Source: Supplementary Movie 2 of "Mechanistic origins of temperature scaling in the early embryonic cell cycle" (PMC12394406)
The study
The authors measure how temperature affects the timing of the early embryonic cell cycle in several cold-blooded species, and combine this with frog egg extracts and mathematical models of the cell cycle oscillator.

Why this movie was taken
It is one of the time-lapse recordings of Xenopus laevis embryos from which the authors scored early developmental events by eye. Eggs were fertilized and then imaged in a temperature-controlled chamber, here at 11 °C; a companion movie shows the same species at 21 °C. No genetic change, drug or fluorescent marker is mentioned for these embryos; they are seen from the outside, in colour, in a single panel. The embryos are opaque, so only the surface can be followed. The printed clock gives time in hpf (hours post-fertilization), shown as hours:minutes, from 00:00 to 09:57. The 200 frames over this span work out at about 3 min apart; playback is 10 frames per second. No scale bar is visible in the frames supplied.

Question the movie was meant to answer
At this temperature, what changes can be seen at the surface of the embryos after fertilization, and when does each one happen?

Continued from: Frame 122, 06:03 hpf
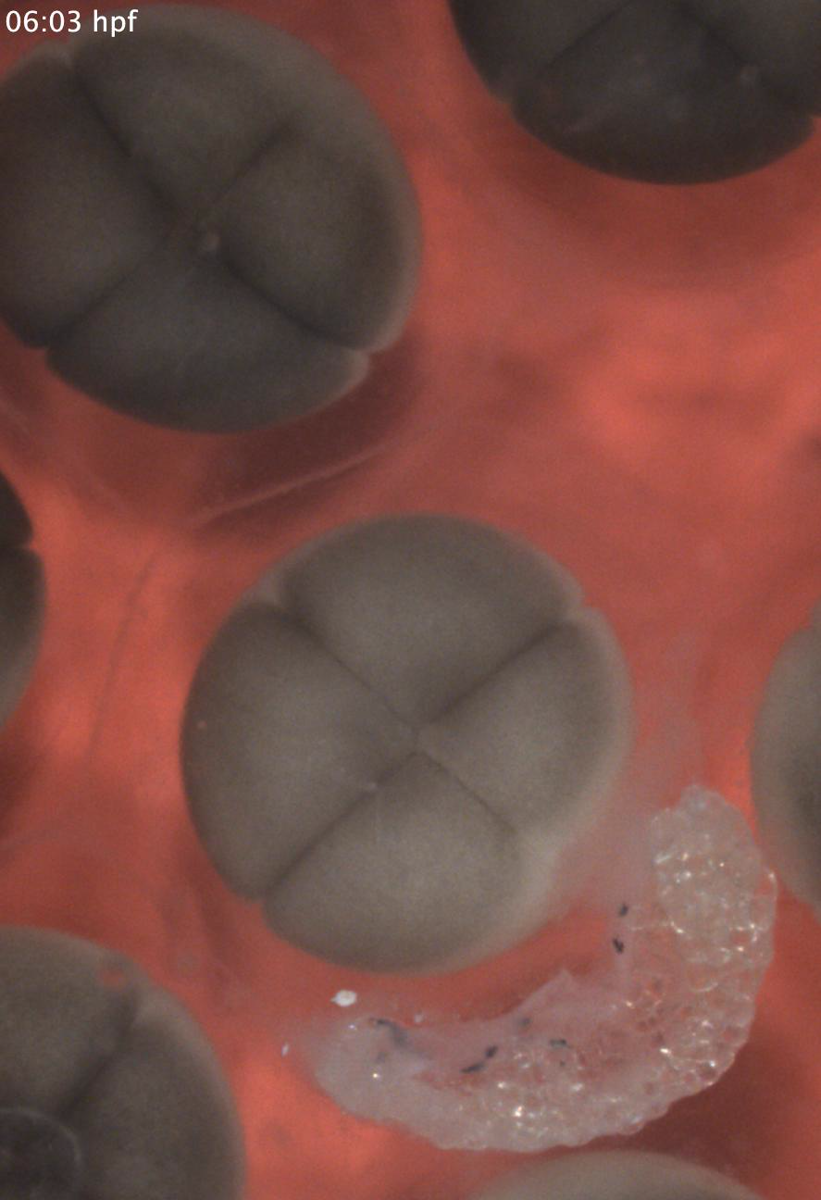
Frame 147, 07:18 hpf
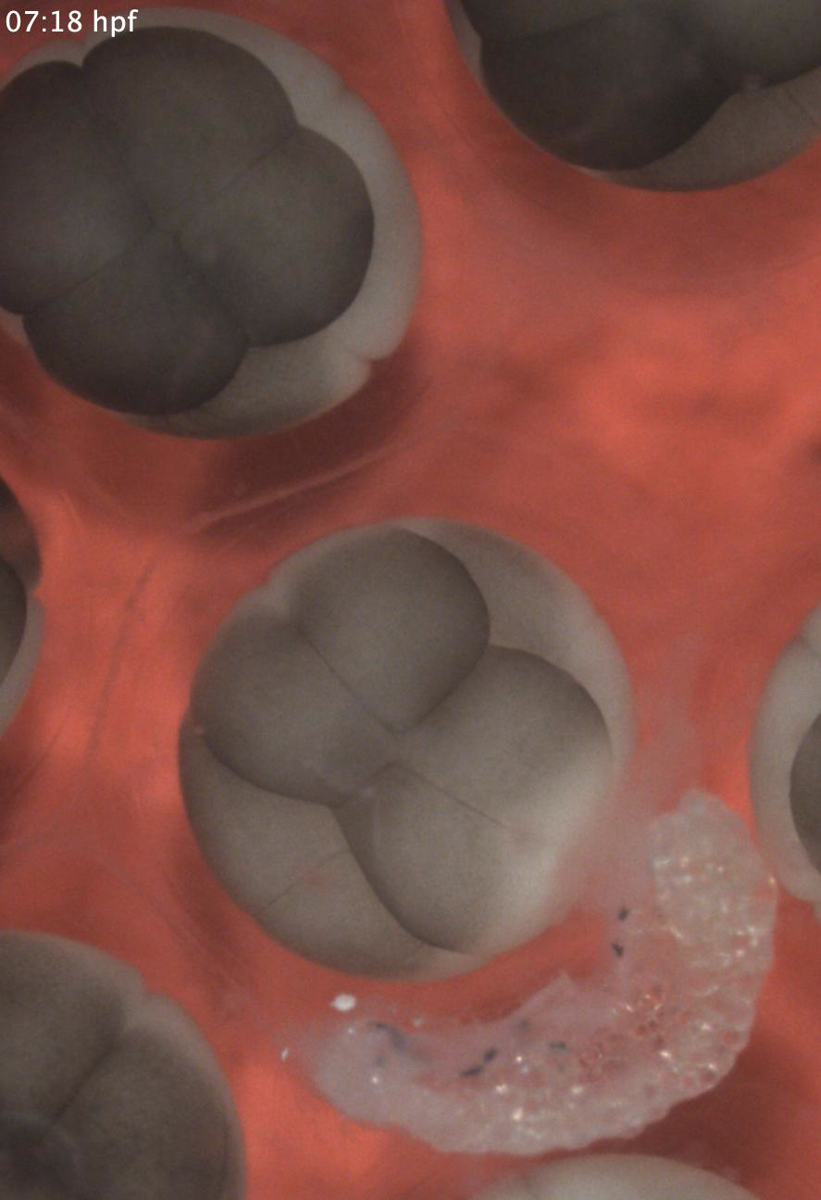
The embryos complete their third division, going from four to eight cells. Curved furrows begin at about 06:57 in the central embryo and 07:03 in the upper-left, about 90 min after the second in each, against about 28 min at 21 °C in the companion, so the oscillator still runs about threefold slower.

In the upper-left embryo the cut crosses the animal–vegetal axis, ringing smaller upper animal cells above a paler lower tier. Known work attributes this asymmetry to vertically oriented spindles displaced animalward by dense yolk. By 07:18 its animal cells have rounded and more pale surface shows beside them, probably lower-tier surface plus new membrane.

The central embryo divides differently. Its cuts run on either side of the pole, roughly parallel to the first furrow, leaving a band of four cells across the pole and a pair on each flank. The second furrow still separates the cells of the lower flank pair, whose surface is nearly as pigmented near the pole, so these cuts are probably nearer vertical than in its neighbour. Its marginal notches soften by 06:27, then deepen by 06:42, perhaps reflecting cell-cycle changes in cortical tension.

The partly hidden lower-left embryo lags, showing only a faint crease near its margin at 07:18.

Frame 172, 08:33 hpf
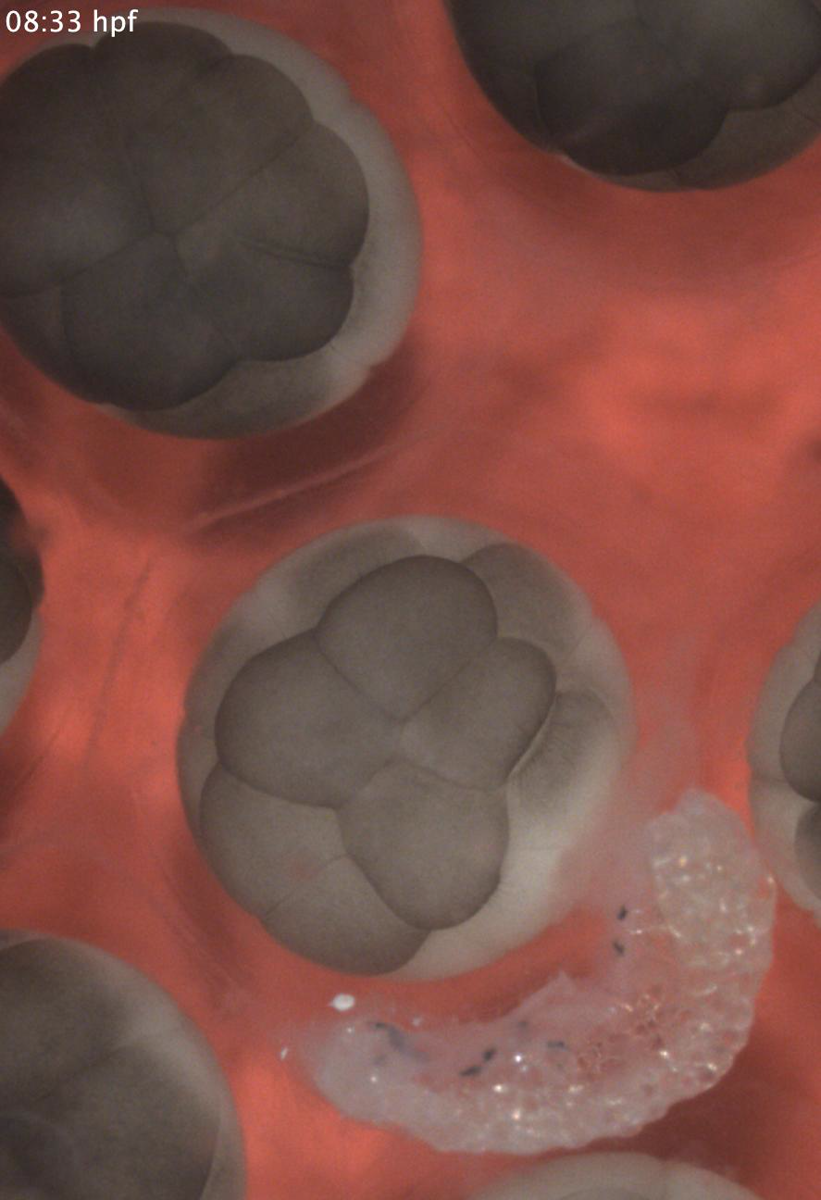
The embryos complete their fourth division, probably going from eight to sixteen cells, although the lower cells are mostly hidden. New furrows begin at about 08:24 in the central embryo and 08:27 in the upper-left, and smaller cells also appear in the upper-right and right-margin embryos. The third-to-fourth interval is about 84–87 min, matching the previous two, so the cycle keeps its cold-slowed pace.

The lagging lower-left embryo completes its third division early in this interval. By 07:21–07:27 a curved furrow separates a pigmented animal cell from a paler lower tier, roughly 20 min behind the central embryo. It shows no fourth furrow by 08:33.

The upper-left embryo's animal cells split by roughly radial furrows, the usual fourth plane. In the central embryo, curved furrows instead leave four smaller polar cells ringed by outer ones. With its third cuts probably near vertical, this one now separates upper from lower cells; spindles following cell shape could explain the swapped order.

Between divisions the blastomeres flatten together and their notches soften, most clearly by 08:09, then deepen at 08:21 before furrows show. This repeat strengthens the link to cyclic cortical tension.

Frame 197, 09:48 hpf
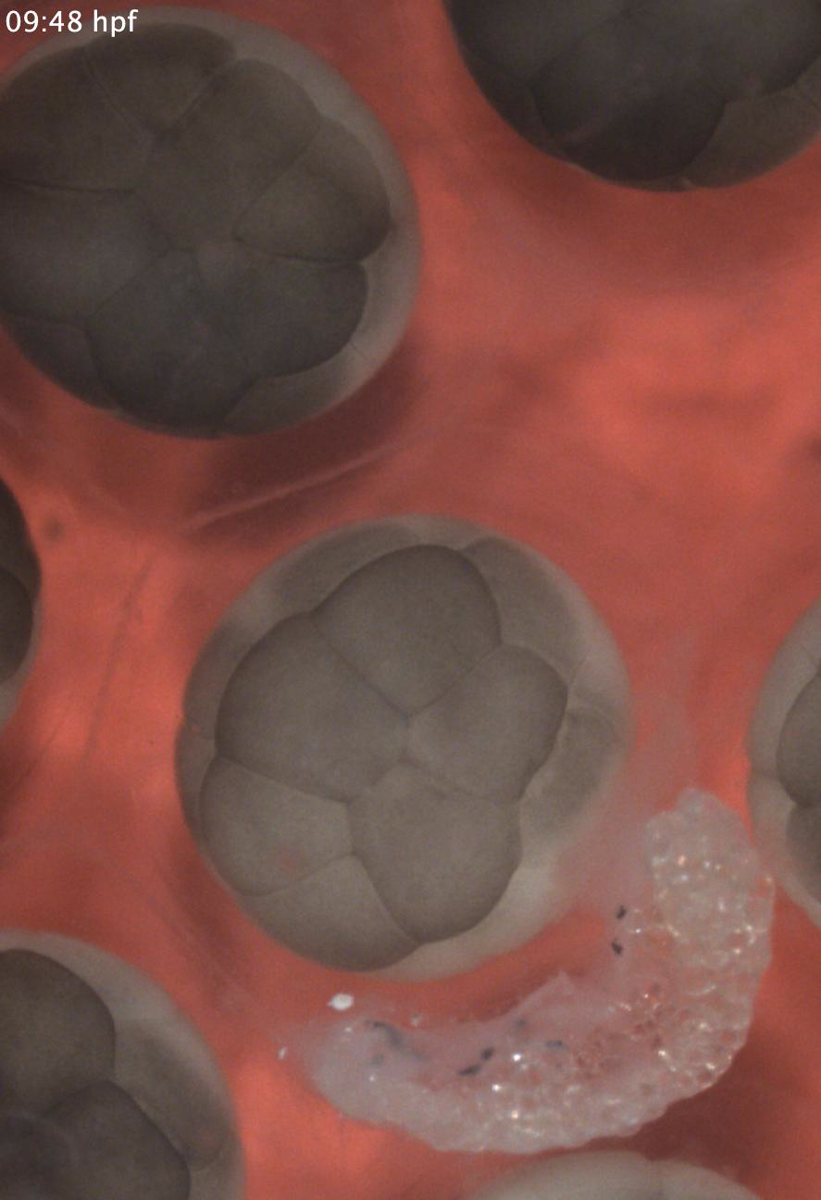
The central and upper-left embryos spend this interval between their fourth and fifth divisions. Their fourth furrows finish at the surface by about 08:45–08:57. In the central embryo, the four polar cells then spread over the pale surface and press against the outer ring, with borders softest near 09:36. By 09:48 their lobes look slightly sharper, perhaps the return of cortical tension before division. No fifth furrow is clear about 84 min after the fourth began, consistent with the threefold slow cycle. Nuclei are probably finishing DNA replication and entering mitosis unseen.

The lagging lower-left embryo carries out its fourth division: a faint groove shows at about 08:42, and by 08:48–08:51 furrows separate rounded, pigmented cells near the pole from paler ones beside them. This comes about 84 min after its third and roughly 15–18 min after the others. Its lag was about 10 min at first cleavage, where a bubble partly hid the furrow, and about 12–21 min at the second and third, so it has held in that range without growing steadily. Its oscillator therefore probably runs at nearly the same period as its neighbours', offset from the start.

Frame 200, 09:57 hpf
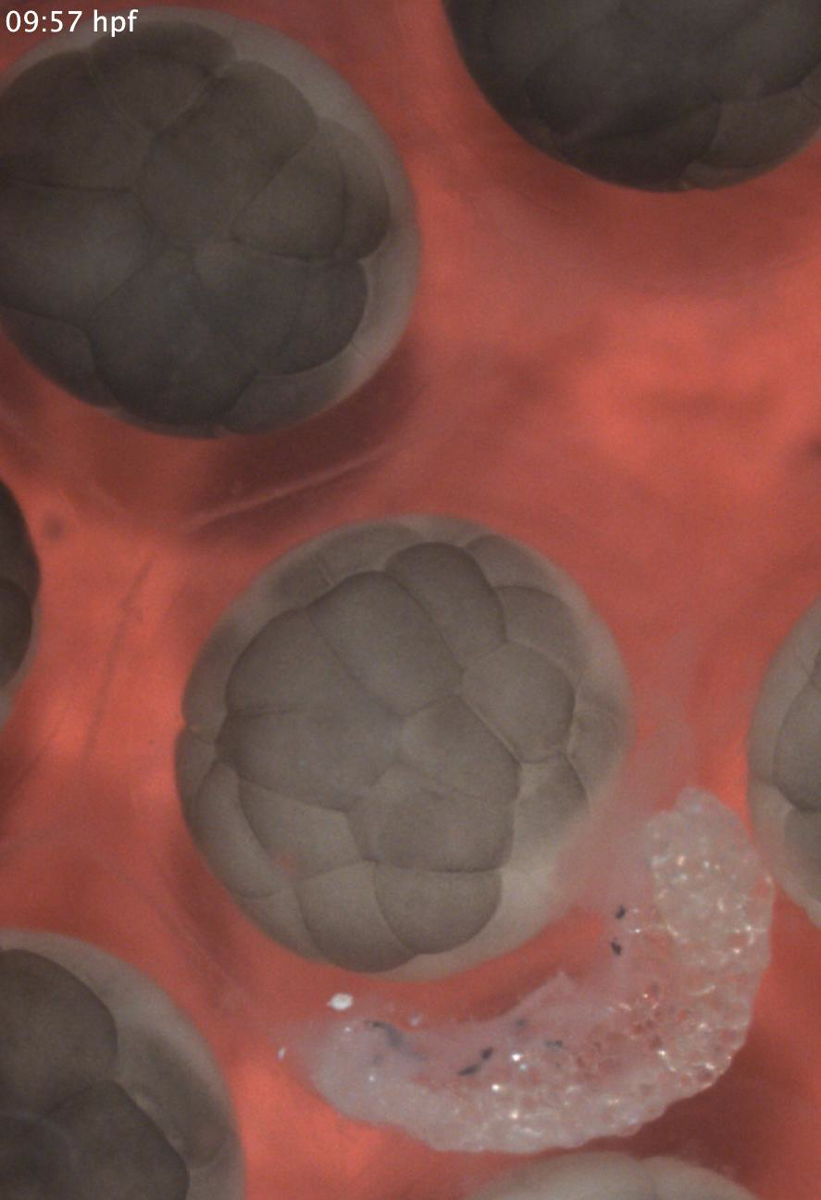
The central and upper-left embryos complete a fifth cell cycle and begin dividing from about sixteen cells toward thirty-two. In the central embryo a faint groove crosses one polar cell at 09:51, clear furrows cut several polar and outer cells by 09:54, and the daughters round up by 09:57. The upper-left embryo follows about 3 min later, its right-hand animal cells splitting. The slight sharpening seen at 09:48 therefore did precede division.

Cells in one embryo do not furrow at quite the same moment. The central embryo's left polar cell has only a short crease at its outer edge, probably an early furrow. Two polar cells split into inner and outer daughters and another splits more radially, consistent with spindles following each cell's long axis.

The fourth-to-fifth interval is about 78–96 min. Cycles two to five thus hold near 85–90 min, about threefold slower than at room temperature, after a first cycle of roughly 4 h. The lower-left embryo shows no new furrow yet, consistent with its lag.

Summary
A fertilized Xenopus egg first responds through its cortex and coats, then a maternal Cdk1–cyclin B/APC oscillator (known from other work, not seen here) drives cleavage without growth. In the central egg, animal pigment draws poleward by 00:24. The eggs then slide inside their lifted envelopes as dense yolk sinks. Most inverted at first, the upper-left egg is still mostly vegetal-side up at 00:33 and nearly upright by 00:45. The animal cortex relaxes until about 01:03.

After a long quiet first cycle, a surface wave sweeps outward from the animal pole: a faint pale zone at about 03:12–03:21, then a darkening that reaches the margin near 03:39, when vegetal rims are widest. First furrows appear at 03:57 in the upper-right embryo, 04:00 in the central and upper-left ones and about 04:09–04:12 in the lower-left. In the central embryo later rounds begin at 05:27, 06:57, 08:24 and 09:51, one every 87–90 min; the upper-left runs 0–6 min behind. Smaller pigmented cells at the pole come to lie above a paler yolky tier. Before fourth furrows show, blastomeres flatten, then notches deepen.

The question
The movie answers this clearly for cleavage and partly for earlier events. Visible events at 11 °C are cortical contraction (00:21–00:24), gravity-driven turning (mainly 00:27–00:45), cortical relaxation (about 00:45–01:03), a surface contraction wave (about 03:12–03:54), first cleavage (03:57–04:12), second (05:27–05:48), third (06:57–07:21), fourth (08:24–08:45) and the start of the fifth (09:51–09:57). The cleavage ranges span embryos, the lower-left one being last.

Sperm entry, envelope lifting and nuclear events are hidden, and 00:00 shows no egg. In the 21 °C companion, strongly inverted eggs turn upright at about 11–14 min, first furrows start at about 1:16–1:24, and the next two intervals are about 28 min. Turning, first cleavage and later cycles are thus all slowed about threefold at 11 °C. One movie at each temperature, with few embryos, cannot exclude modest differences in scaling between phases.

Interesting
1. The lower-left embryo lags about 10 min at first cleavage and about 12–21 min at the second to fourth, so its lag does not keep growing. Variation may arise mainly at fertilization or in the first cycle, with similar periods afterwards. The upper-left egg was also inverted yet kept pace, so inversion alone is an unlikely cause. Confidence is moderate; score many embryos and correlate first-cleavage time with later periods.

2. The surface wave reaches the margin about 20 min before first furrowing. A similar pale-then-dark wave crosses the 21 °C embryos several minutes before their furrows, so cold appears to stretch the same sequence. In Xenopus such waves are tied to Cdk1 activation and inactivation at first mitosis (PMC4227238), but Cdk1 is not reported here. Confidence is moderate to high for the wave and moderate for its cause. Side-view kymographs with a Cdk1 sensor, plus activated unfertilized eggs and Cdk1 inhibition, would test it.

3. The central embryo may have swapped its third and fourth cleavage planes, which could mean spindles follow cell shape. Confidence is low to moderate because its lower cells are hidden. Image spindles from several angles and compare frequencies across temperatures and in gently compressed embryos.

